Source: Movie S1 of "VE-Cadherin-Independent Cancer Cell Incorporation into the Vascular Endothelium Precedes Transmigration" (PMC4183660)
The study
The authors place metastatic cancer cells on top of a cultured layer of human umbilical vein endothelial cells (HUVECs), a model of the blood vessel lining, and film how the two cell types interact. They compare this with how leukocytes cross the endothelium, and test inflammatory activation with TNF-α and the stiffness of the substrate.

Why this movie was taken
It is the basic live view of MDA-MB-231 human breast cancer cells on a HUVEC monolayer on fibronectin-coated glass. The monolayer is untreated (no TNF-α). Single panel, phase contrast, no fluorescent marker. At the start the added cancer cells are round and bright white; the HUVECs beneath are flat and dark. Later, brightness alone does not identify a cell type. The clock at upper right gives time after plating the cancer cells (hours:minutes:seconds), from 00:00:00 to 21:45:00, about 5 min per distinct frame (worked out from the clock and frame count). Scale bar 50 µm.

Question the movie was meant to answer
What do the cancer cells and the endothelial cells do over time after the cancer cells are added, and does the monolayer change?

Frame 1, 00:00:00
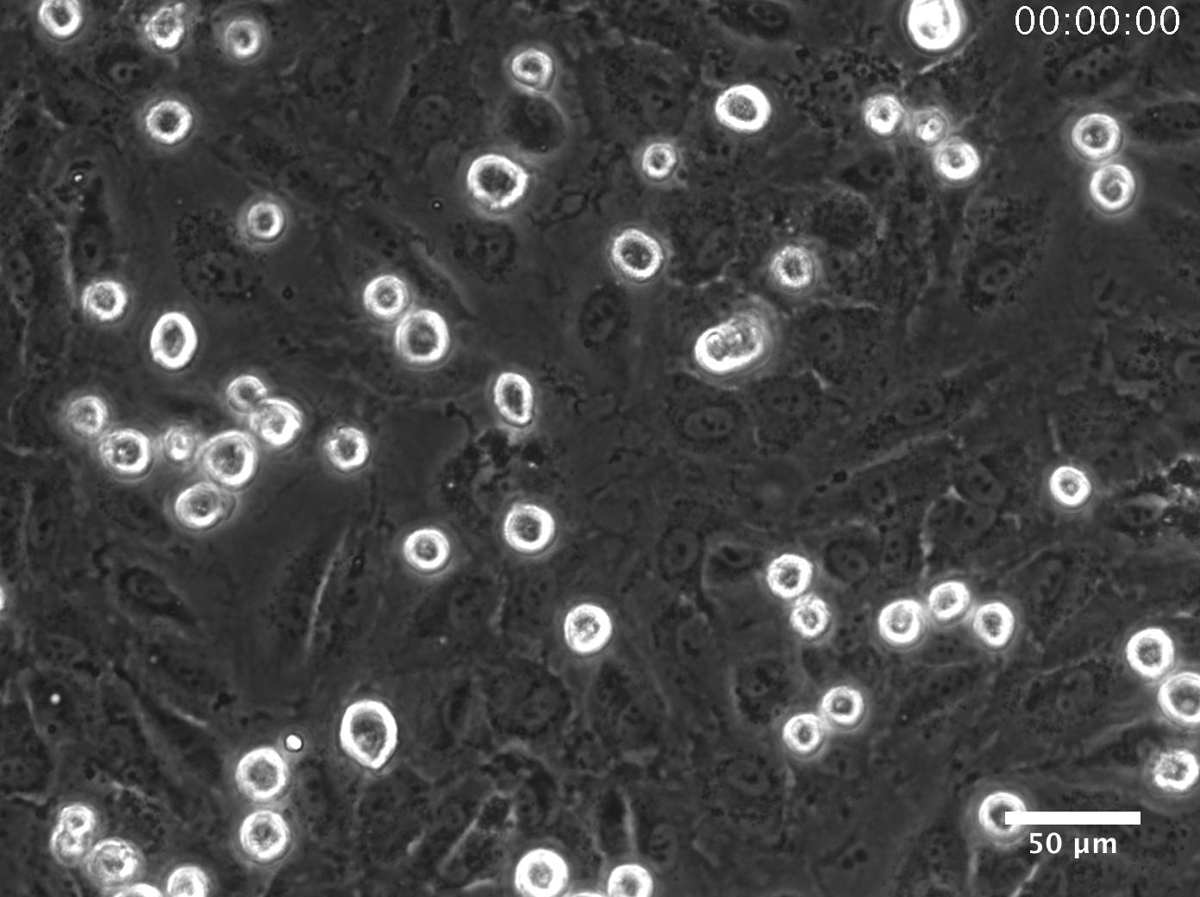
The system is a model of a vessel wall meeting circulating tumour cells. HUVECs form a thin sheet on fibronectin-coated glass, joined in a healthy monolayer by VE-cadherin junctions anchored to actin, which limit what passes between cells. To leave the blood, a cell must adhere, open a path at or through these cells, and reach the matrix below. Leukocytes do this through selectins, chemokines and integrins, and the endothelium usually reseals behind them. The movie asks whether MDA-MB-231 cells, highly motile and mesenchymal, behave similarly on endothelium without TNF-α activation, or alter the sheet.

At plating, the cancer cells are still spherical, about 15–20 µm across and strongly refractile, as expected for cells rounded by detachment whose cortical tension has not yet been countered by adhesion. They sit singly or in small groups, probably from settling together or incomplete dissociation. None shows a clear lamella, so firm attachment cannot be judged. Beneath them, the HUVECs are well spread, with oval nuclei, nucleoli and granular perinuclear cytoplasm. The sheet looks largely continuous, with no obvious large gap, although phase contrast cannot show whether junctions are sealed. This is the baseline: cancer cells on top, endothelium apparently not yet displaced.

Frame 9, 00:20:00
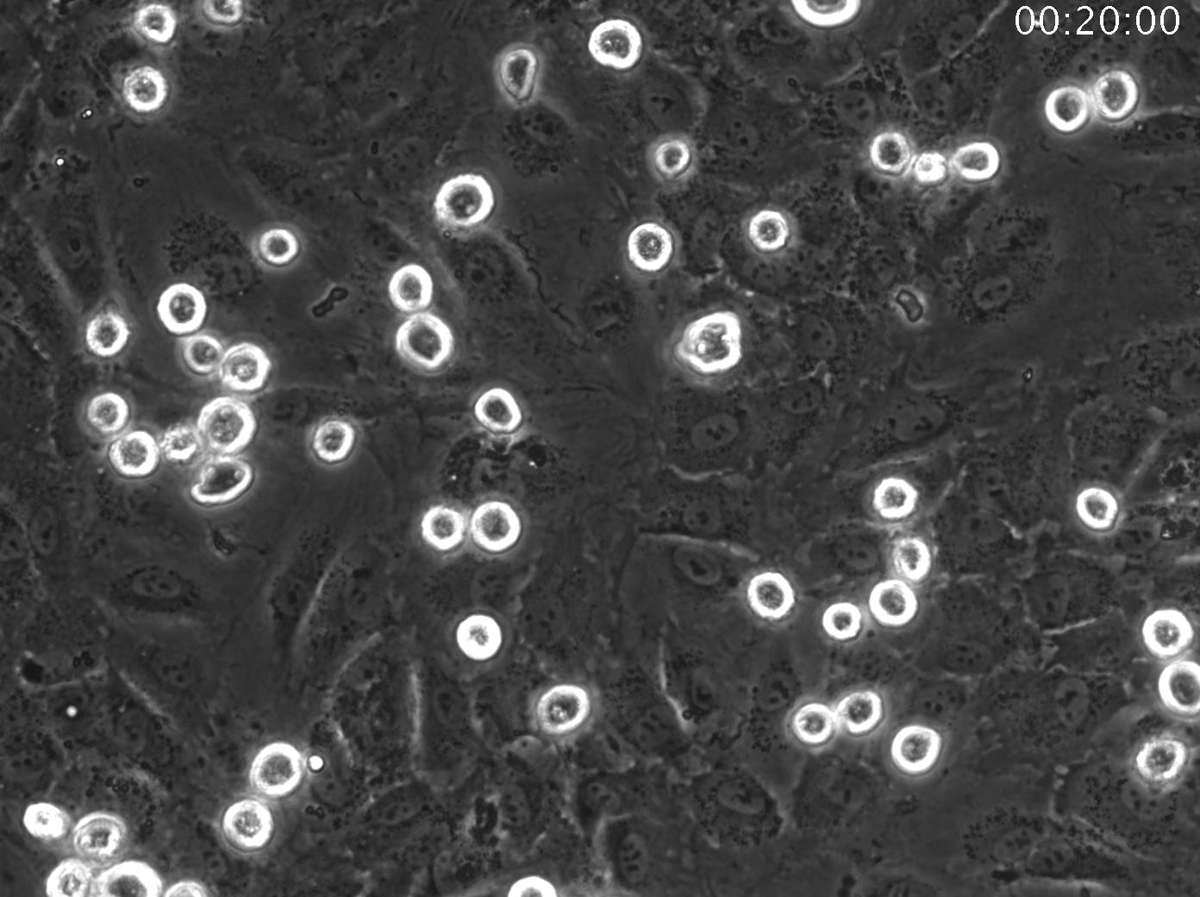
The cancer cells are mostly still rounded and weakly held, so cortical tension probably still outweighs adhesion. Several shift by tens of micrometres in different directions, and a chain of three swings round while staying together. The fastest seems to travel about 70 µm in 5 min, far too fast for mesenchymal crawling, so it was probably carried or rolled by the medium rather than moved by selectin-type rolling. A few cells push out irregular blebs or veils, and at least one then rounds up again: they are probing the surface without committing to adhesion.

One large rounded cell behaves differently. Between 2:30 and 7:30 it loses its refractile shape and becomes a ruffled, granular disc, then flattens until it is hard to tell from the sheet by 17:30. This suggests integrin engagement and actin-driven spreading, but it could be a cancer cell or a HUVEC re-spreading.

The HUVECs brighten along a few borders, probably small edge movements, but no obvious gap opens.

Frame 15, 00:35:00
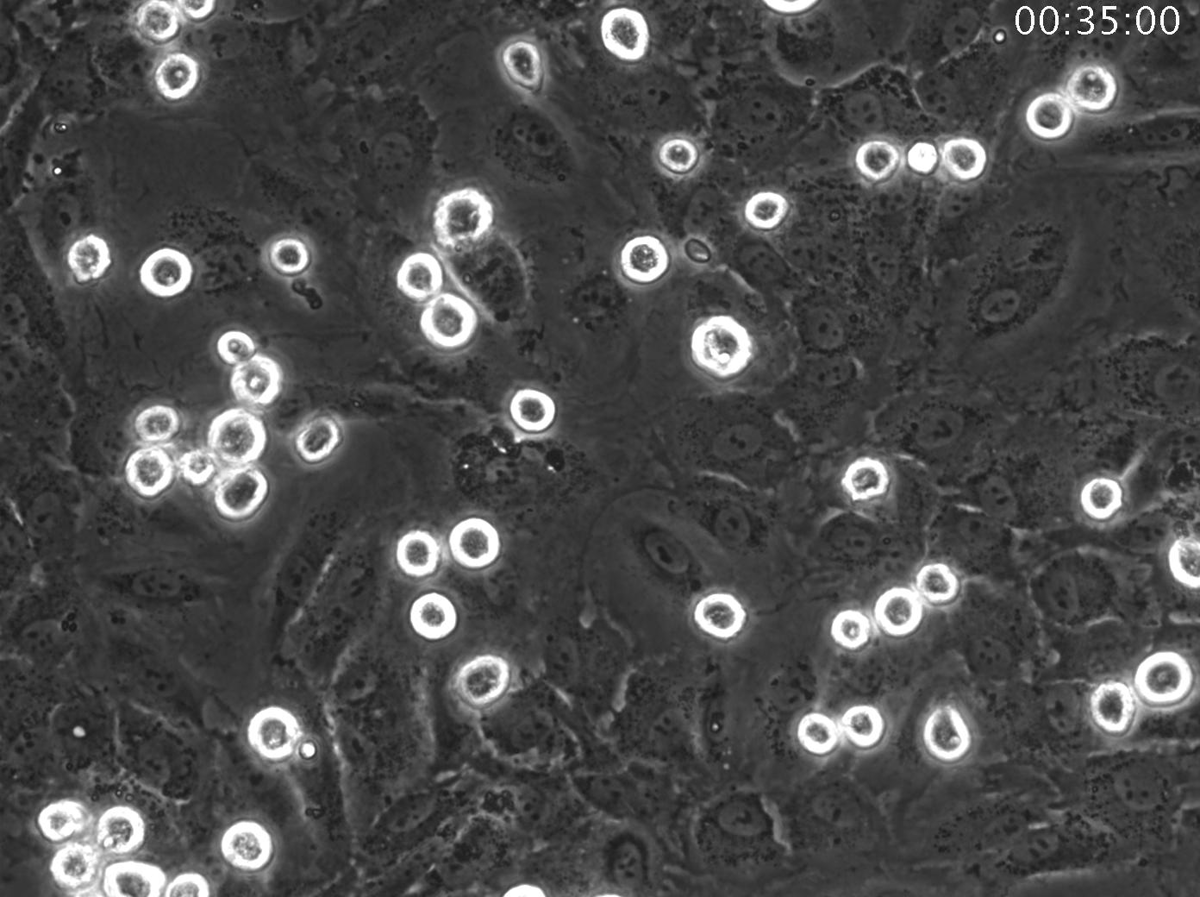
The cancer cells are still probing rather than spreading: 35 min after plating, nearly all remain rounded and refractile on the endothelium. One cell in the large cluster pushes out rounded lobes from about 22:30 to 32:30, then pulls them in and is compact again by 35:00. The large irregular cell near the centre of the field does much the same. Reversible lobes like these fit blebbing, in which actomyosin pressure drives membrane outward and a rebuilt cortex retracts it, without adhesions that hold the protrusion in place. A few cells become pear-shaped, perhaps through a local attachment.

Cells also shift by roughly 10–30 µm and some neighbours separate, so their contacts are loose; drift and weak adhesion could both contribute.

The HUVECs remodel more visibly, with several borders becoming scalloped or ruffled, which suggests local lamellipodial activity or slight edge retraction. This occurs away from cancer cells too, so it cannot be attributed to contact with them. No clear gap opens.

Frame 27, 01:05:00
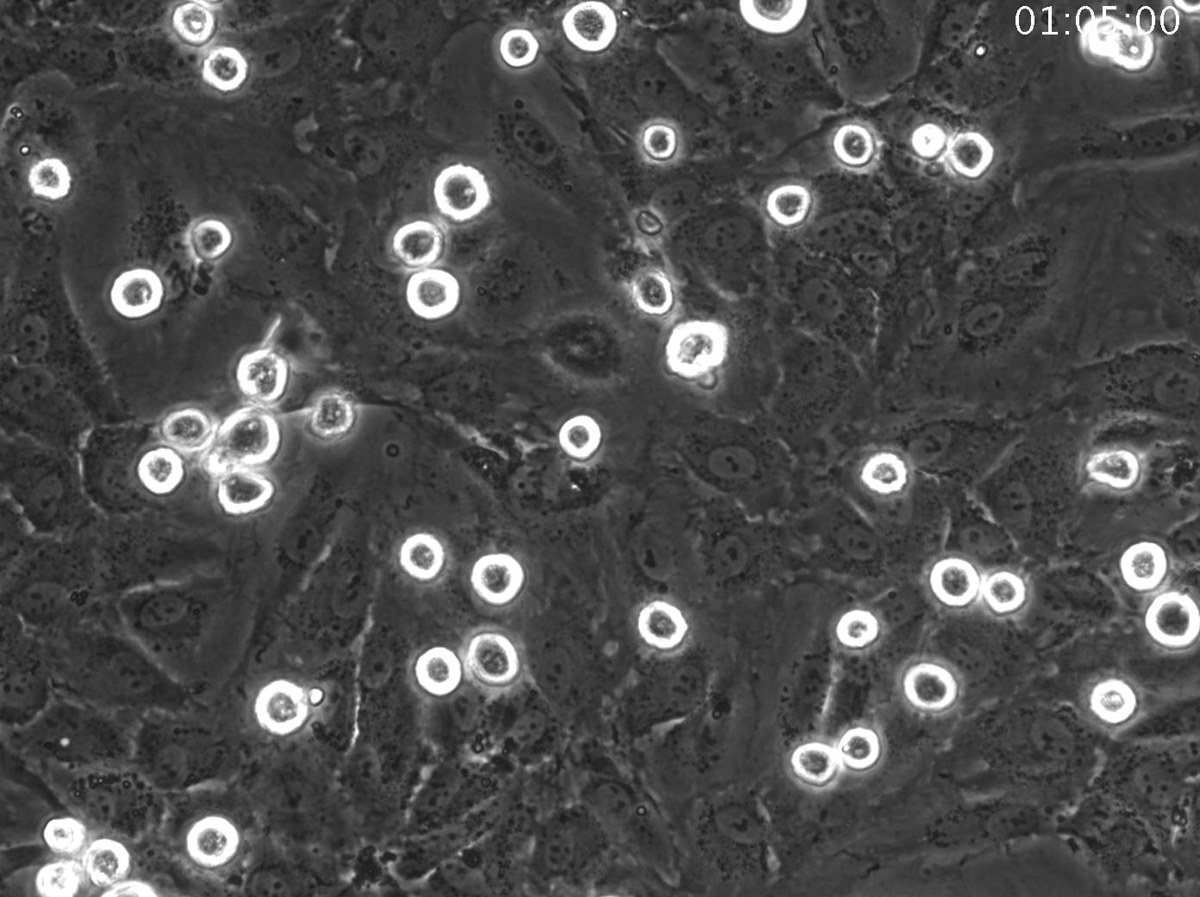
A few cells in the large cluster start to pass from reversible probing to lasting attachment, while most cancer cells are still rounded after an hour. The small cell at the cluster's tip loses its refractile shape between about 40 and 50 min and does not round up again. A dim, flattened patch with a thin, bright edge remains in its place. It has probably formed integrin adhesions that let actin-driven spreading overcome cortical tension, but phase contrast cannot tell whether it lies on the HUVECs or has slipped between them. The bright edge could be its own margin or a lifted endothelial border.

Other cells are less settled. A neighbour in the cluster elongates by 45 min, shortens by 50, then deforms again. The small cell in the middle of the cluster becomes lobed at 55 min and is less distinct afterwards, through blebbing, spreading or damage. The large central cell still extends and retracts lobes.

The HUVECs keep remodelling their borders, but no clear gap opens, so any entry so far causes no obvious wider disruption.

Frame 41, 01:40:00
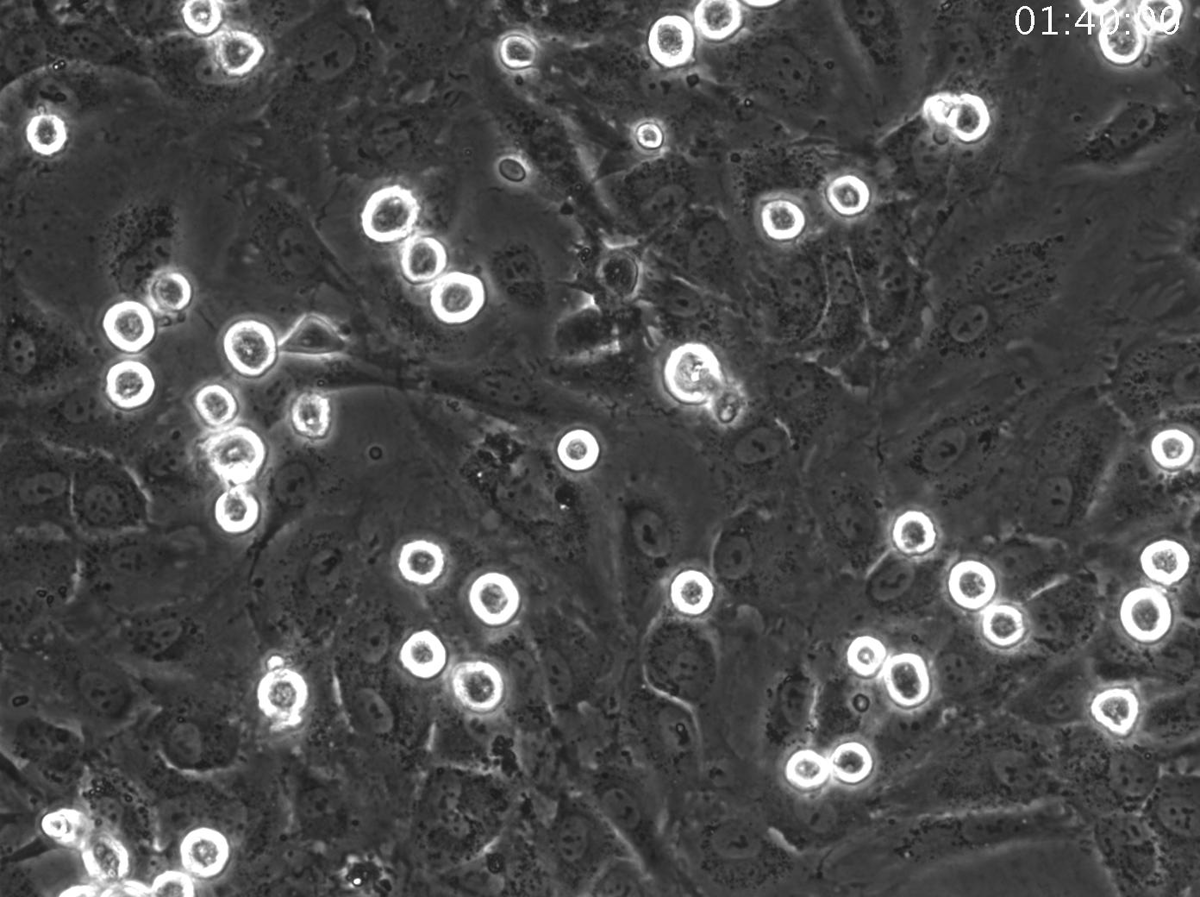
A HUVEC divides beside the large central cell while a few cancer cells begin to lie within the sheet and most still sit round on top. A flat cell of the sheet draws in to a dark, bright-rimmed disc about 30 µm across by 1:12. A bar, probably the aligned chromosomes, crosses it at 1:15–1:22; the disc cleaves at 1:27, and two flat daughters share a straight, bright border by 1:32. The sheet is therefore proliferating, and rounding alone does not identify a cancer cell.

Between this cell and the large central one, a refractile cell flattens within about 5 min (1:05–1:10), is a small lens by 1:17 and stays a low disc with a bright rim until 1:40. This is probably integrin-driven spreading, with depth unresolved.

At the cluster's tip, the flattened cell becomes a small polygon outlined by bright edges between about 1:17 and 1:35. This strengthens the case for lasting attachment and fits insertion between HUVECs, though a small gap or a cell spread on top would look similar.

Other contacts remain reversible: one cell leaves the large cluster and settles beside another. HUVEC borders keep shifting, but the sheet shows no widespread opening.

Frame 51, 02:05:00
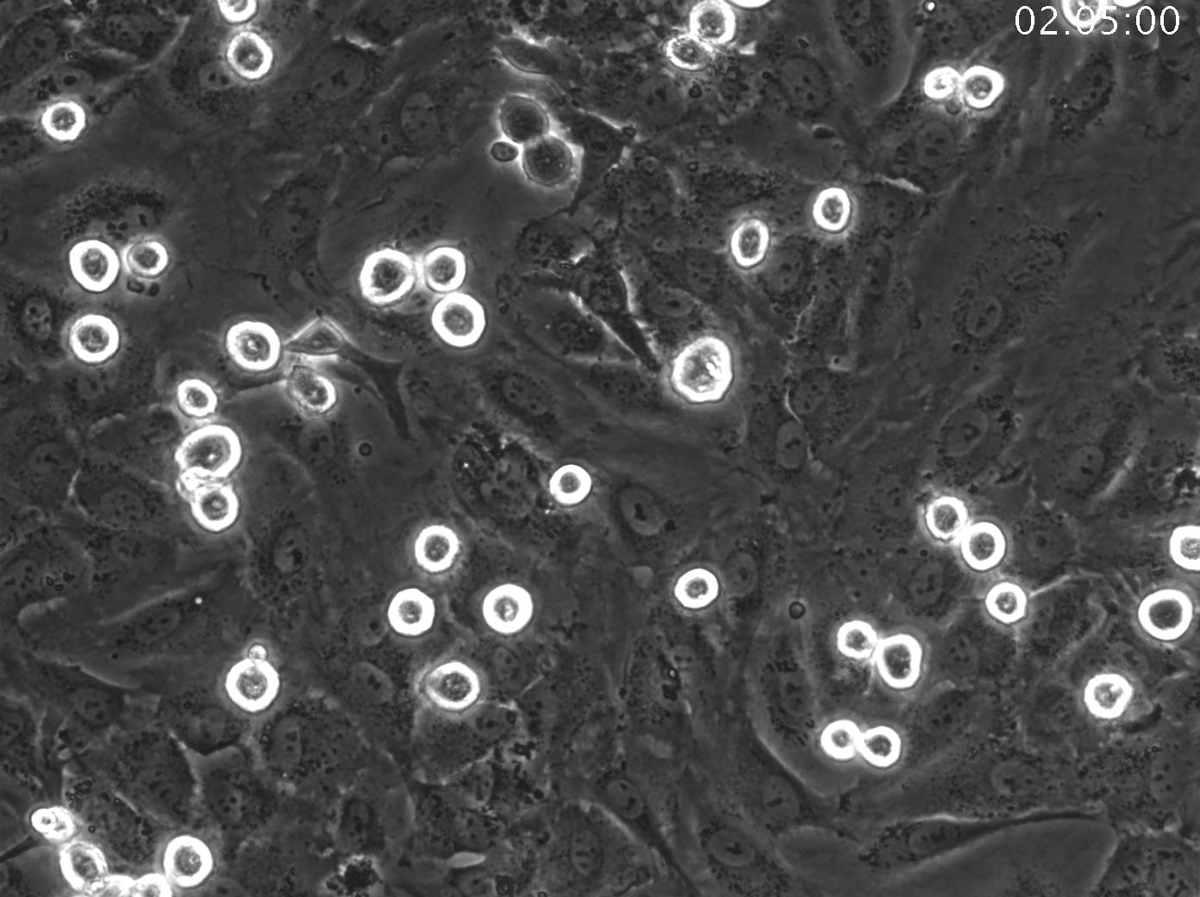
The endothelium is still turning over beneath the cancer cells: a second cell within the sheet, apparently a HUVEC, divides. Its narrow body thickens into a spindle by about 1:47, shortens to an oval by 2:00, and is two equal, touching discs by 2:05, which fits mitotic rounding followed by cytokinesis. Right next to it, a round cell flattens to a tailed lens between about 1:42 and 1:50, so spreading and division happen side by side.

Near the large central cell, the low, bright-rimmed cell does not round up. From about 1:45 it appears continuous with a dark process, and by 2:00 it is a tapered, bright-edged spindle. It is probably a cancer cell polarising among HUVECs, unless the process belongs to a neighbour.

At the insertion site, the polygonal cell keeps its place. The long, dark process beside it shortens into a branched, angular body by 2:05, probably through actomyosin retraction, although contact with the cancer cell is not shown to be the cause. A second cell moves up against this site and becomes lobed and less refractile from about 2:00.

The large central cell sends out a broad lobe around 1:45 and rounds up again, so its protrusions still do not hold.

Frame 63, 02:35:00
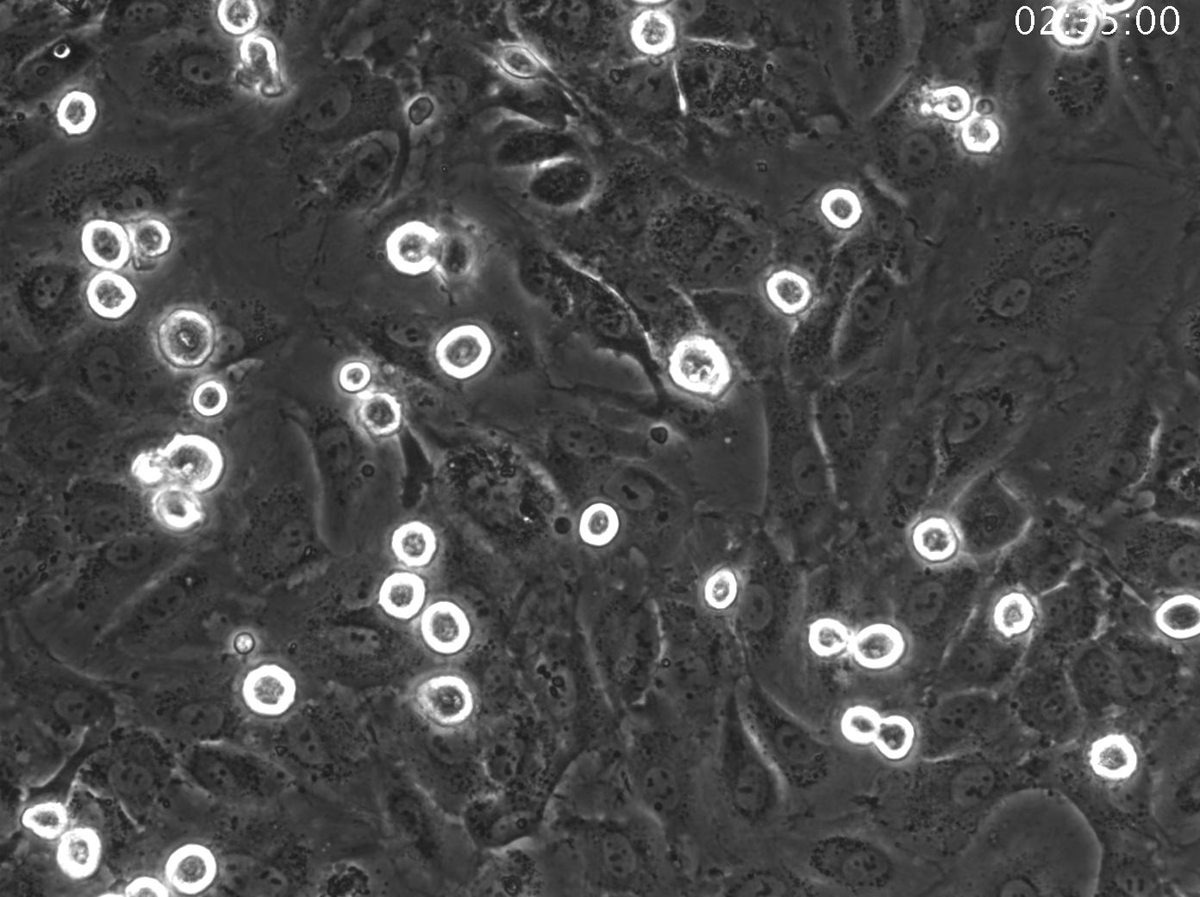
Cancer-cell attachment can be reversed even after flattening: the polygonal cell at the cluster's tip narrows to a lens by 2:10 and is small, round and refractile again by 2:15. My reading of lasting attachment there was wrong. Its adhesions probably released or were overcome by cortical contraction, and it then shifts alongside its neighbour while the nearby dark process keeps shortening.

Two other cancer cells now flatten. One member of a pair is a clear refractile sphere at 2:22, widens into a thin-rimmed disc by 2:25–2:27 and is a dark, angular patch with bright edges by 2:35, so full spreading takes little more than ten minutes once it starts. Another, beside a round neighbour, dims to a hazy disc from about 2:30. This fits integrin-driven spreading, perhaps with entry between HUVECs, although depth is unresolved. The tapered cell beside the large central cell keeps its spindle shape, so not every spread cell lets go.

The HUVEC daughters flatten into dark ovals with a bright border between them, so the sheet is reabsorbing them after division.

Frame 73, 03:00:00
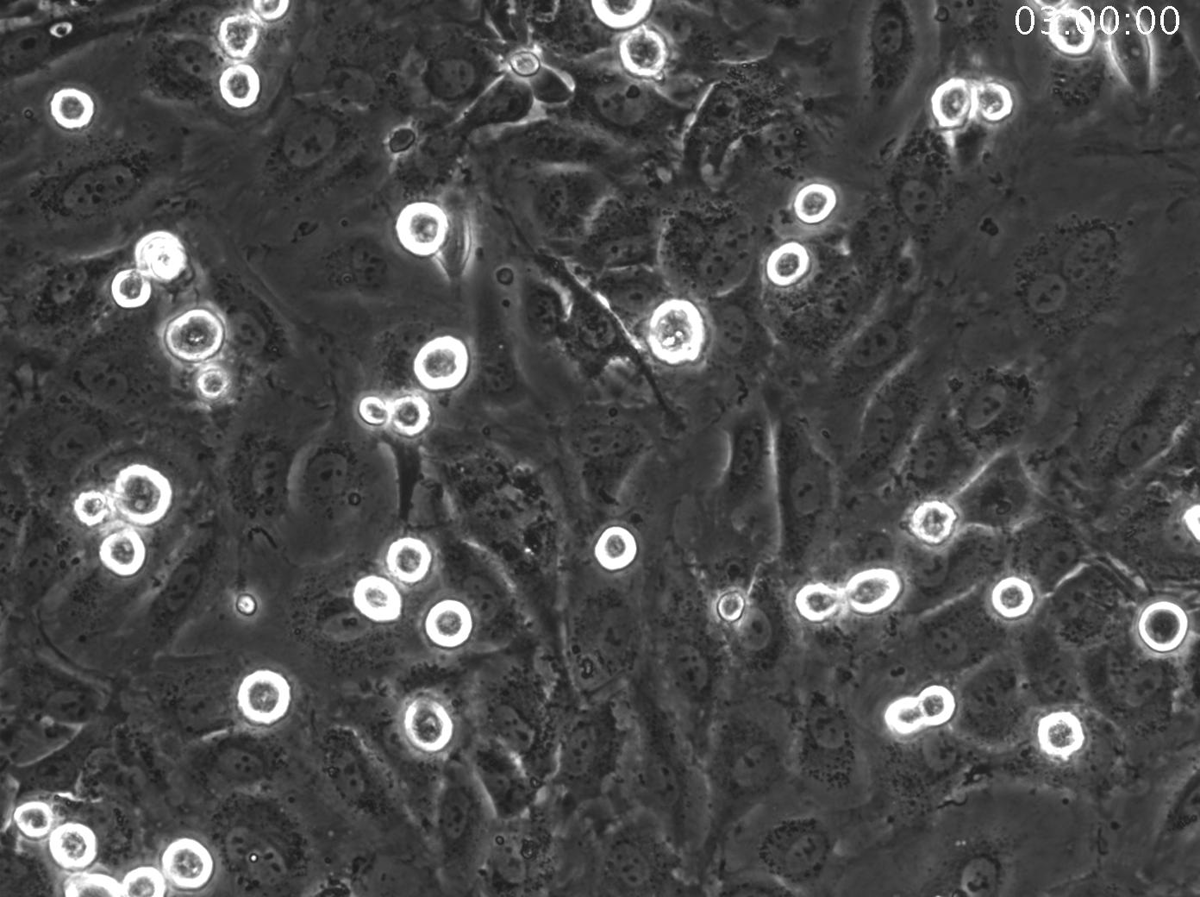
Cancer-cell attachment is now splitting into cells that hold and cells that still let go. The hazy cell beside its round neighbour does not round up; from about 2:47 it draws out into a narrow spindle with bright edges, as if polarising or wedging between HUVECs. The angular patch seen at 2:35 also persists. A similar tapered cell appears beside a round cell near the edge of the field by 3:00, probably another newly spread cancer cell.

Elsewhere, a small cell flattens to a faint disc around 2:47–2:52, then contracts again, while other lobed cells become compact, so cortical tension still often wins. In one trio, a cell appears to ride onto its neighbour by 2:55, suggesting weak anchorage below.

Next to the HUVEC daughters, the cell that flattened to a lens at about 1:45 also draws in, becoming a small, bright ring by 2:47 with dark lobes between bright arms around it. The lobes could be local HUVEC retraction opening small gaps, or thin cells spreading around the contracted one. The HUVEC daughters become difficult to distinguish, and the surrounding sheet stays largely continuous.

